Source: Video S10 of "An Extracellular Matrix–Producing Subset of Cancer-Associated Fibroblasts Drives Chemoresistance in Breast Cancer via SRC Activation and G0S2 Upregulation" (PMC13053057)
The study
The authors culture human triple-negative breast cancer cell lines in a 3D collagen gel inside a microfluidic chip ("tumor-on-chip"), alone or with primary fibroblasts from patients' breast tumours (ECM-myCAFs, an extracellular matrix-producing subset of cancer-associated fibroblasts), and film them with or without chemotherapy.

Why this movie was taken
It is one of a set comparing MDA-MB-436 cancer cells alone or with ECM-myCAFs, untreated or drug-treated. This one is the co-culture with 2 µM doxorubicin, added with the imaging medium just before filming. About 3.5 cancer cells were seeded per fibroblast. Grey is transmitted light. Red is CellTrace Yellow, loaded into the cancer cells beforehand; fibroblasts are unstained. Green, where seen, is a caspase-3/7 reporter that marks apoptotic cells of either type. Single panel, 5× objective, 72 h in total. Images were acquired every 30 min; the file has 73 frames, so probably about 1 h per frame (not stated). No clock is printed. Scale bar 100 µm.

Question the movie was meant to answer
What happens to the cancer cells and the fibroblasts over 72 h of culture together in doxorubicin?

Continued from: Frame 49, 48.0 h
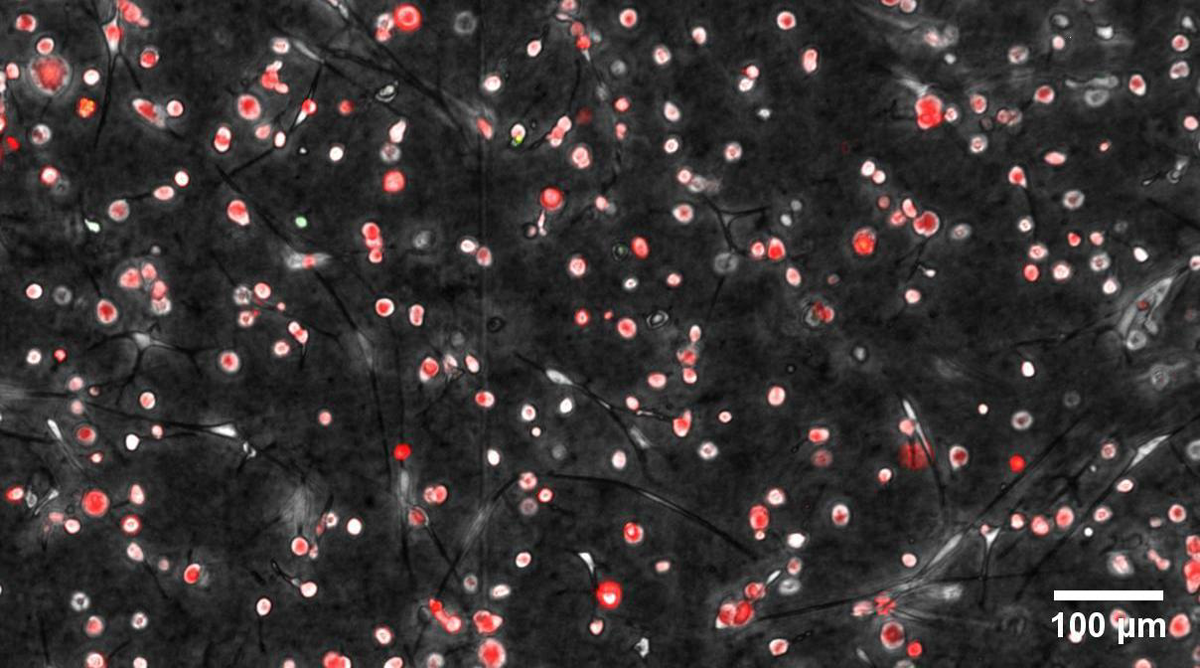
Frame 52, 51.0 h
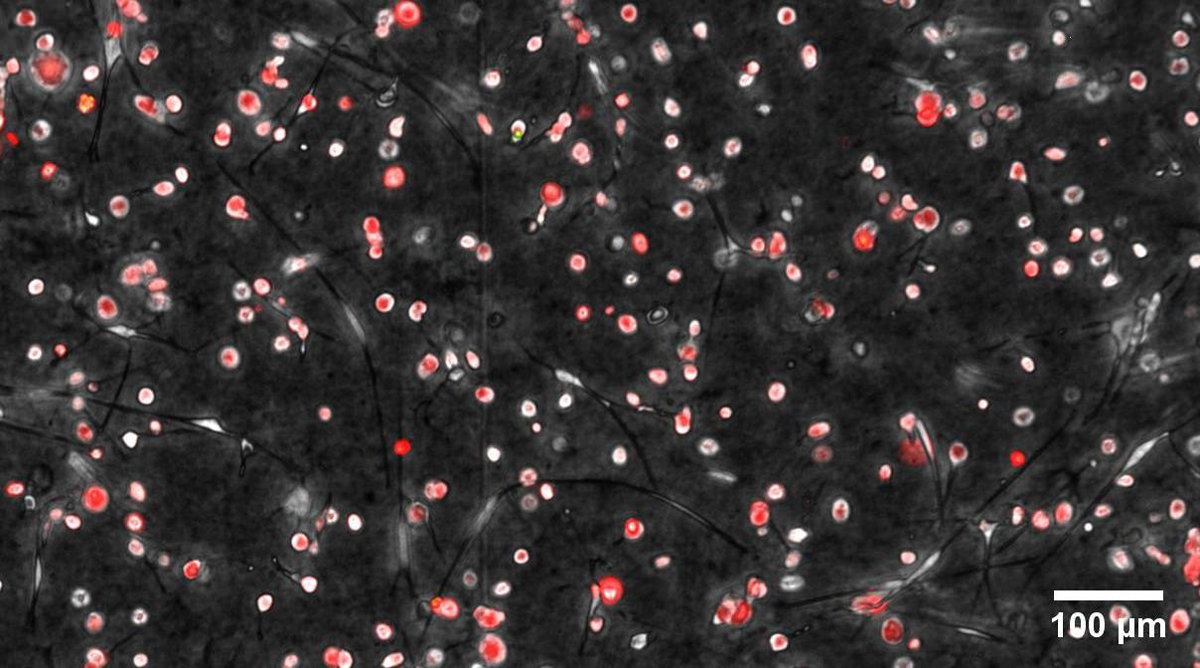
The fibroblasts keep crawling and changing shape at 51 h of doxorubicin, so their adhesions and actomyosin probably still turn over. The left-hand fibroblast that regrew arms shifts its body toward one side while lengthening an arm downward. In the lower-left corner a compact one stretches into a spindle and moves about 70 µm. Another extends along a large bright cancer cell, sliding past it without visibly displacing it. A fan-shaped, streaked fibroblast at lower left draws into a rounder body without caspase-3/7 signal, more likely retracting than dying, while the broad one at the right edge narrows.

Apoptosis stays scattered and its timing differs between cells. The two rounded fibroblasts on the left lose their signal by about 49 h, leaving compact bodies. A grainy unlabelled body beside a central cancer cell is positive around 49 h and negative by 50 h; whether it is a fibroblast is uncertain. In contrast, the lobed cancer cell at upper left has now been positive for about 10 h and the large one right of centre for about 8 h, so these keep the reporter and have probably not yet lost their membranes. A cancer cell at lower left of centre becomes clearly positive by 50–51 h. Most cancer cells persist without obvious expansion.

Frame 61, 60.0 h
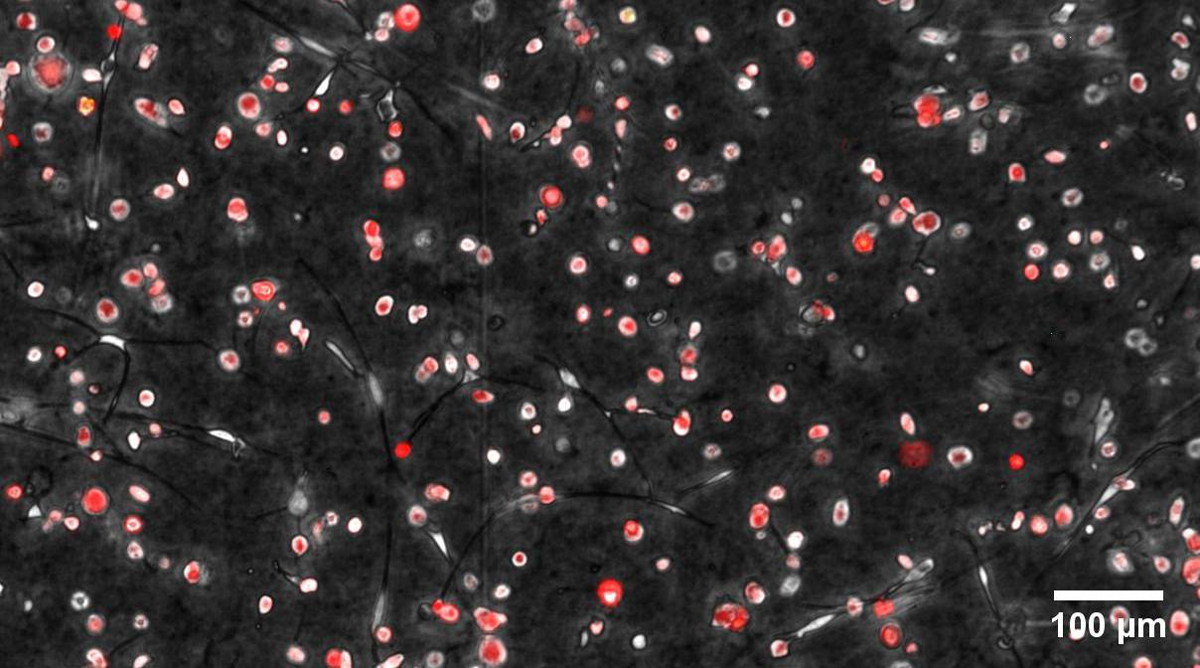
More fibroblasts now die, some straight from migration, while others still exert force at 60 h of doxorubicin. At the bottom, an angular unlabelled body with a short process becomes caspase-3/7-positive at 54 h and is negative and smooth by 60 h. Beside it, the fibroblast that had been sliding past a large bright cancer cell is still a long spindle at 54 h, shortens by 56 h, is positive at 57–59 h and ends as a small shrunken body. At lower left, the spindle seen crawling at 51–53 h is reduced to a small bright body by 56 h and a speck by 60 h, so it has probably died too. Spread, moving cells can thus fail within a few hours.

The survivors still pull on their neighbours. A cancer cell touched at the right at 52–54 h is drawn into a lobed, tailed shape by 56–57 h, then rounds up by 58–60 h without caspase signal. It probably yielded to fibroblast or collagen tension rather than migrating. The branched fibroblast nearby becomes a spindle and moves about 50 µm, and one left of centre spreads long arms from among cancer cells. The fibroblast carrying the dead cancer cell brings that body against another cancer cell by 60 h.

The lobed cancer cell at upper left and the large one right of centre stay caspase-positive, and a labelled cell at the top becomes positive at 60 h. Most cancer cells persist without obvious expansion.

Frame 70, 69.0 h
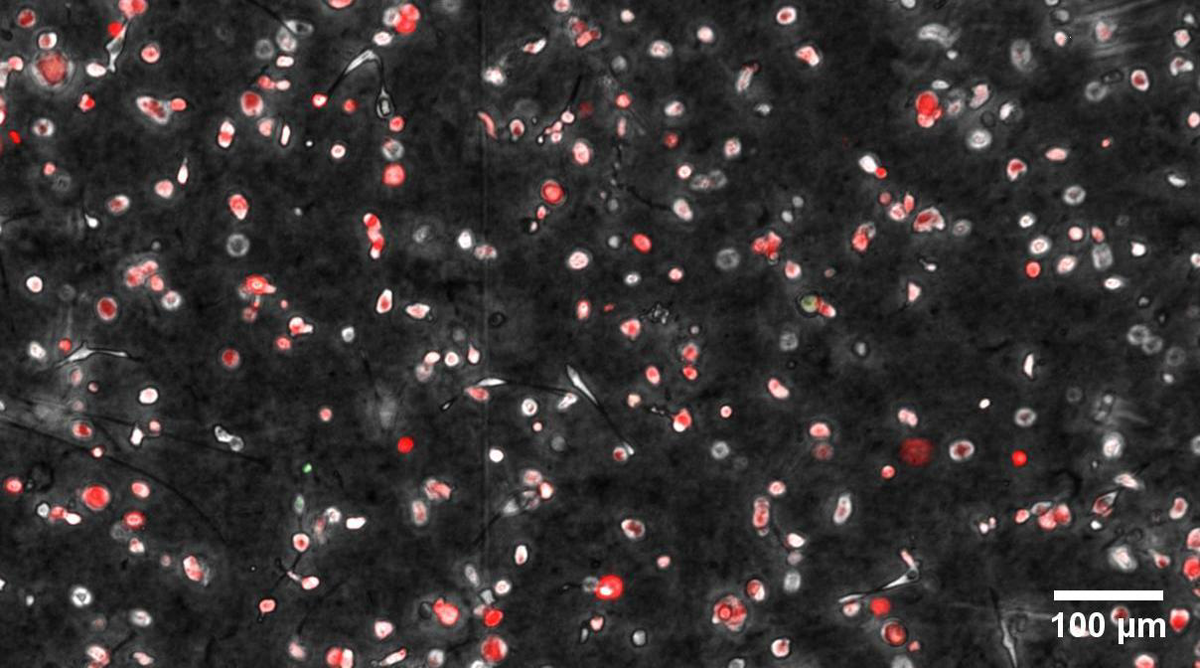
The spread fibroblasts are fewer, but those left keep pulling and crawling up to 68 h. A small one left of centre shortens along a neighbour's long process, becomes angular, and reaches a cancer cell by 68 h. The star-shaped fibroblast at the left redirects its arms, and a nearby cancer cell is drawn out at 64–68 h, then partly recoils. At 69 h the fibroblast picture changes everywhere at once: the long spindle near the centre blurs in place, a hazy body turns sharp, and the whole field shifts slightly sideways. A focus change probably accounts for much of this, so it should not be read as sudden stromal death. One spindle of the lower-right band does appear to draw in to a compact body, and the far end of the arching process below the centre is lost.

Sporadic death continues without a wave. The lobed cell at upper left condenses and is negative by 62 h, about 20 h after its signal began. The large cancer cell right of centre flares at 66 h, then is negative and ragged at 67 h, probably as its membrane gives way. Left of centre, a fibroblast spread until about 64 h thins to a small body with faint caspase-3/7 signal, and a positive speck lies beyond its tip by 67–69 h, so it is probably dying. An unlabelled cell right of centre is weakly positive at 69 h. Most cancer cells persist without obvious expansion.

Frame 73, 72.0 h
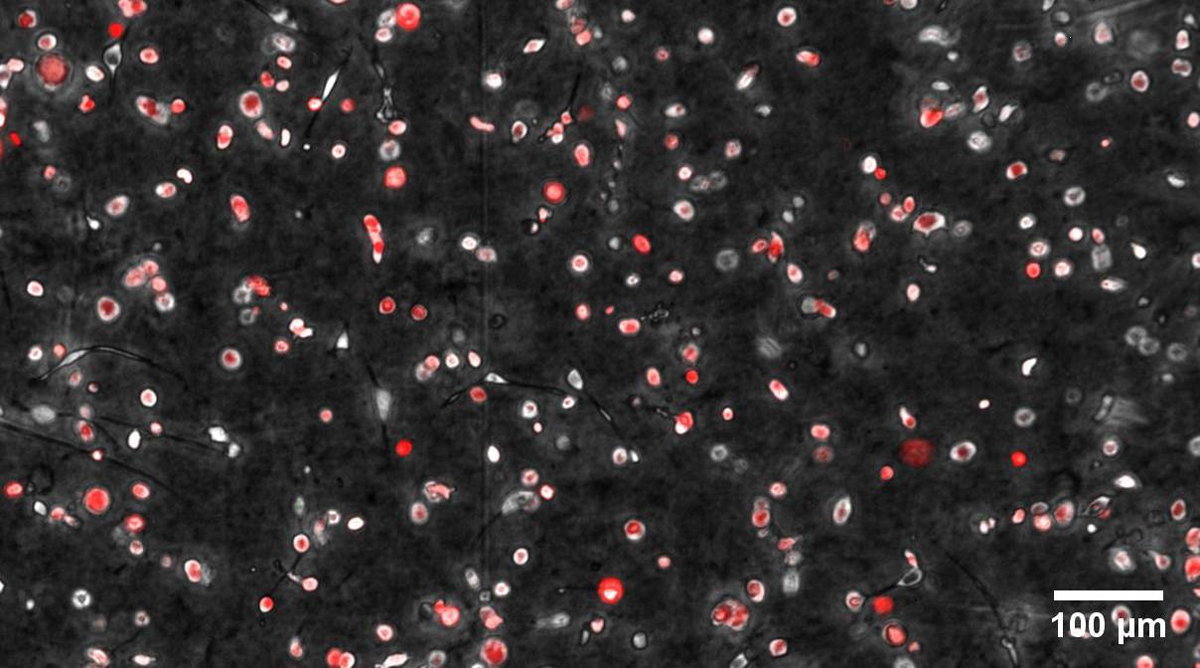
The surviving fibroblasts are still at work at 72 h, and much of the network that seemed to vanish at 69 h is back. The long spindle near the centre is sharp again with its process at 70 h, and the arching pair above the lower centre and the long fibroblasts at the left edge are still extended, so the 69 h change was mostly loss of focus. Some losses are real: the lower-right spindle that drew in stays compact, and the far part of the lower arching process does not return. Near the top left, a bent fibroblast straightens into a spindle by 70 h. A compact unlabelled cell left of centre becomes a spindle at 70 h, then shortens to an angular body by 71–72 h. Actomyosin and adhesions are therefore probably still working.

Death remains scattered: the positive speck fades by 70 h and the weakly positive cell right of centre by 71–72 h, while the thinned fibroblast left of centre keeps only a faint trace. In a left-hand cluster, CellTrace becomes ragged beside hollow-looking, unlabelled bodies without visible caspase signal, possibly membrane failure or breakdown, though cells shifting in depth could contribute.

Most cancer cells persist without obvious expansion. They may be arrested, but these cells also expand only modestly without drug over three days, so a steady number alone does not prove it. An intact outline does not prove viability, and brief caspase signals understate cumulative deaths.

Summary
MDA-MB-436 cells and ECM-myCAFs share a collagen gel in which the fibroblasts do most of the moving. Doxorubicin is known to trap topoisomerase II and break DNA, so division should fail before the cytoskeleton does. Consistent with this, fibroblasts kept crawling, extending and retracting to the end: many were star-shaped at 0–14 h, and long spindles and aligned bands were prominent by 33–51 h. They sometimes stretched cancer cells, which then rounded up again, probably through adhesion or collagen tension. Cancer cells mostly stayed put; a rough count of all compact bodies falls only about 9%. Caspase-3/7 signal appeared in one very large cancer cell by 4 h and then in scattered cells, for a few hours in most but about 20 h in some. Unlabelled cells, probably fibroblasts, were positive from 17 h, and more from 39 h on, several traceable to spread fibroblasts. Spread fibroblasts became gradually scarcer; the sudden loss at 69 h was mostly a one-frame focus change.

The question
The movie answers it partly. Over 72 h most cancer cells persist in place without expanding, and apoptosis is scattered, with only a handful positive at any time. The fibroblasts are not simply resistant: several round up, shrink and turn caspase-positive, while others stay motile at 72 h. In the companion movies of fibroblasts alone in doxorubicin, those from one patient are nearly all lost by about 48 h and those from another largely stay spread, so this culture lies between. Untreated cancer cells also expand only modestly (roughly 8% with fibroblasts, 18% alone), so a steady number here is weak evidence of arrest. Cancer cells alone in doxorubicin show more caspase-positive spots late (about 15 against 3 near 66 h), which would fit protection by fibroblasts, but this is one field each with different backgrounds. Viability is not reported.

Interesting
1. Fibroblasts die on two schedules. A star-shaped one and a spindle became compact by about 22 h but turned caspase-positive only at 43 and 47 h, whereas others went from spread to positive within about 1–3 h. Some compact ones spread again. I am fairly confident of the tracking, less of the cause: slow drug injury, detachment, or both. A fibroblast label, an integrin-signalling reporter and an untreated control would test it.

2. A fibroblast curled around a cancer cell by 24 h, the cell was caspase-positive until about 30 h, and its shrunken CellTrace-labelled body then travelled with the fibroblast until about 60 h, over 100 µm. It could be adhesion or engulfment. My confidence is good for the carriage and low for engulfment. Confocal stacks with a fibroblast membrane label and a pH-sensitive dye would test it.

3. The change from stars to spindles, and CellTrace shrinking within a wider pale outline, might look like drug effects. Both also occur in the untreated co-culture, where total CellTrace falls as far (to about 40%). They are therefore not evidence of damage by themselves. My confidence is fairly high; γH2AX, p21 and washout regrowth would separate dying from arrested cells.

